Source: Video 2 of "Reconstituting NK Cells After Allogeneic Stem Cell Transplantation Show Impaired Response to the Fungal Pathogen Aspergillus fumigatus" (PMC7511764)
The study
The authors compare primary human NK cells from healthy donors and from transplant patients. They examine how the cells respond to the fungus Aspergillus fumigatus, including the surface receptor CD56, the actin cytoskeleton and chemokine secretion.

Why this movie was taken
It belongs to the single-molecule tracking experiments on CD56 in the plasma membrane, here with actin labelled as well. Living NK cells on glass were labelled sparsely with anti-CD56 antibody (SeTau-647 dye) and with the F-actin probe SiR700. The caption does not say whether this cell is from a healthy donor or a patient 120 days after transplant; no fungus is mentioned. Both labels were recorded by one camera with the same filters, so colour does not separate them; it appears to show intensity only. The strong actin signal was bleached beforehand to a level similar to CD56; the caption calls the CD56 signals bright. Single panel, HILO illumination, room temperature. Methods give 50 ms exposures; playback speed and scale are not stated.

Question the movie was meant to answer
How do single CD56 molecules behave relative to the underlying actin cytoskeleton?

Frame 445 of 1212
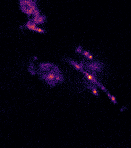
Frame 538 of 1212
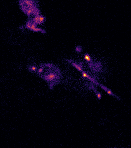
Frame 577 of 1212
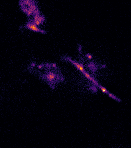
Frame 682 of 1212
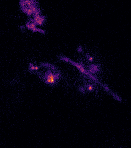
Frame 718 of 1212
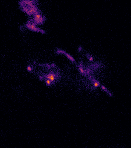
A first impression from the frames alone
One CD56 candidate appears corralled on a short stretch of the process, bounded by the two places where other membrane touches it. Seen: a mid-process spot recurs from 415 to the end. It runs toward the lower end (832-877), returns by 934, reaches the pivot near 967, leaves again (1002-1015) and makes another excursion (1037-1106), yet is not seen to settle beyond either contact. The earlier track analysis in the summary found confined diffusion. Known: in other cells, membrane-actin links and picket-fence structures restrict diffusion. Inference: the boundaries may be membrane or glass contacts and not actin along the shaft, because the actin line continues past both. Dye replacement during short gaps would weaken the single-molecule reading.

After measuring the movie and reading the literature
Receptor spot paces one stretch of a process
A glowing spot, probably one or a few labelled CD56 receptors, stayed for much of one film on the middle third of a thin actin-rich cell extension, but it changed its way of moving midway and met other spots at both ends, so fixed fences at the two contacts are not shown.

This film shows one thin actin-rich process of an NK cell. A branch meets it at an upper pivot (s~25 px) and flanking membrane joins it lower down (s~47-53). Both labels share one camera, so calling the bright spots CD56 follows the caption.

The tests that would decide the claim, a membrane dye, contact imaging, separate colours and many tracks, cannot be run here. What can be run is mixed.

A mid-shaft spot is there from 424 to 1105, then a dimmer one to the end. It covers s 27-49 and makes the described runs between pivot and lower contact. That it is one molecule is not secured. It comes beside a flank spot at 802-811 and merges with a pivot spot at 967-970; a bright-only linker breaks the path and carries one part into the pivot region, to s=20.5. Spot strength halves near 1105. It may also have come from the pivot at 415-424.

For a corral: the range is small for a free walk (P 0.017-0.19 by step size), the exact interval is rarely kept (P 0.0015-0.035, chosen afterwards), and turning points cluster somewhat at the extremes (6 of 11, P 0.027-0.14). Bright tracks passed s=48 and s=50 in 0 of 5 visits each, and s=26 in 1 of 12. An earlier spot also turned back near s 47-48.

Against a fixed corral between the two contacts: a fitted box has calibrated P=0.083. Passages are also 0 at s 56-60, away from the drawn contact. Only 2 of 6 upper turns are at the lower contact. In the slow period (424-790) the motion levels off (P 0.006-0.016) but at s 27-40, short of that contact; afterwards motion is persistent, faster than a random walk (P 0.005-0.035), with ordinary range (P 0.53, 0.32). So neither one fixed box nor plain free diffusion fits. Changing motion with possible swaps is my preferred reading (about 55%); partial barriers about 25%; a Y junction or overlap about 12%. The cause is untested.

The source reports motion along actin and subdiffusion per cell, not boundaries; Figures 7 and 8 show no tracking. The nearest opened paper finds almost one-dimensional random motion of viruses on protrusions. Video 1 has no shaft. The claim is limited to this one process.

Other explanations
1. Real partial barriers at pivot and lower contact (about 25%). For: 0 of 5 passages at s=48 and at 50, 1 of 12 at 26; 2 of 2 clear mid-spot visits to the lower contact turned back (877, 1051); an earlier spot also turned back near s 47-48 at frame 187. Against: 0 passages also at s 56-60 with no contact drawn there; calibrated box P=0.083; slow period ends short of the lower contact; pivot identity exchange. Missing tests: membrane dye, interference reflection, two separate colours, many tracks; none can be run on this film.
2. Overlapping processes or a Y junction, the lower arm continuous with the flank and not with the middle (about 12%, inference). For: a spot moves between flank and contact, s 46-56, at 595-802; shaft kinks at s~50 late. Against: early images show one smooth line.
3. Focus loss as the limit (about 5%). Against: 120 bright detections beyond s 52, some while the mid-spot is at the contact. Only 21 below s 22, so the upper side is tested weakly.
4. Display, splice or drift artefact (about 3%): not supported.

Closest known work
Nearest opened: PMC2518865, single viruses on HeLa filopodia and retraction fibres, with random almost 1D motion and under 10% confined. Same: 1D motion along actin-rich protrusions. Different: virus cargo, no contact-bounded stretch. Left as new: only the unproved idea that contacts bound CD56 on an NK process. Also opened: PMC7511764 (source); PMC3183067, tracking on tubular membranes, along-axis steps give the right D; PMC5077179, myosin 10 in filopodia, membrane D ~0.2 um2/s; PMC7358009 (passages) and PMC11216564 (no match), no CD56 tracking found. Abstract only: PMC4262254 (septin barrier at spine necks), PMC5500227 (actin fences).

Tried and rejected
Free path-finding jumped to other spots at 600-680, so masks were used. Low-threshold crossing rates mixed in actin speckle and showed no drop at s=50 or 26. First turning-point code returned nothing (bug), redone in a check. Ridge wobble near s=50 was contaminated by the flank. Plain single-D free diffusion, my first reading, is rejected by MSD shape.

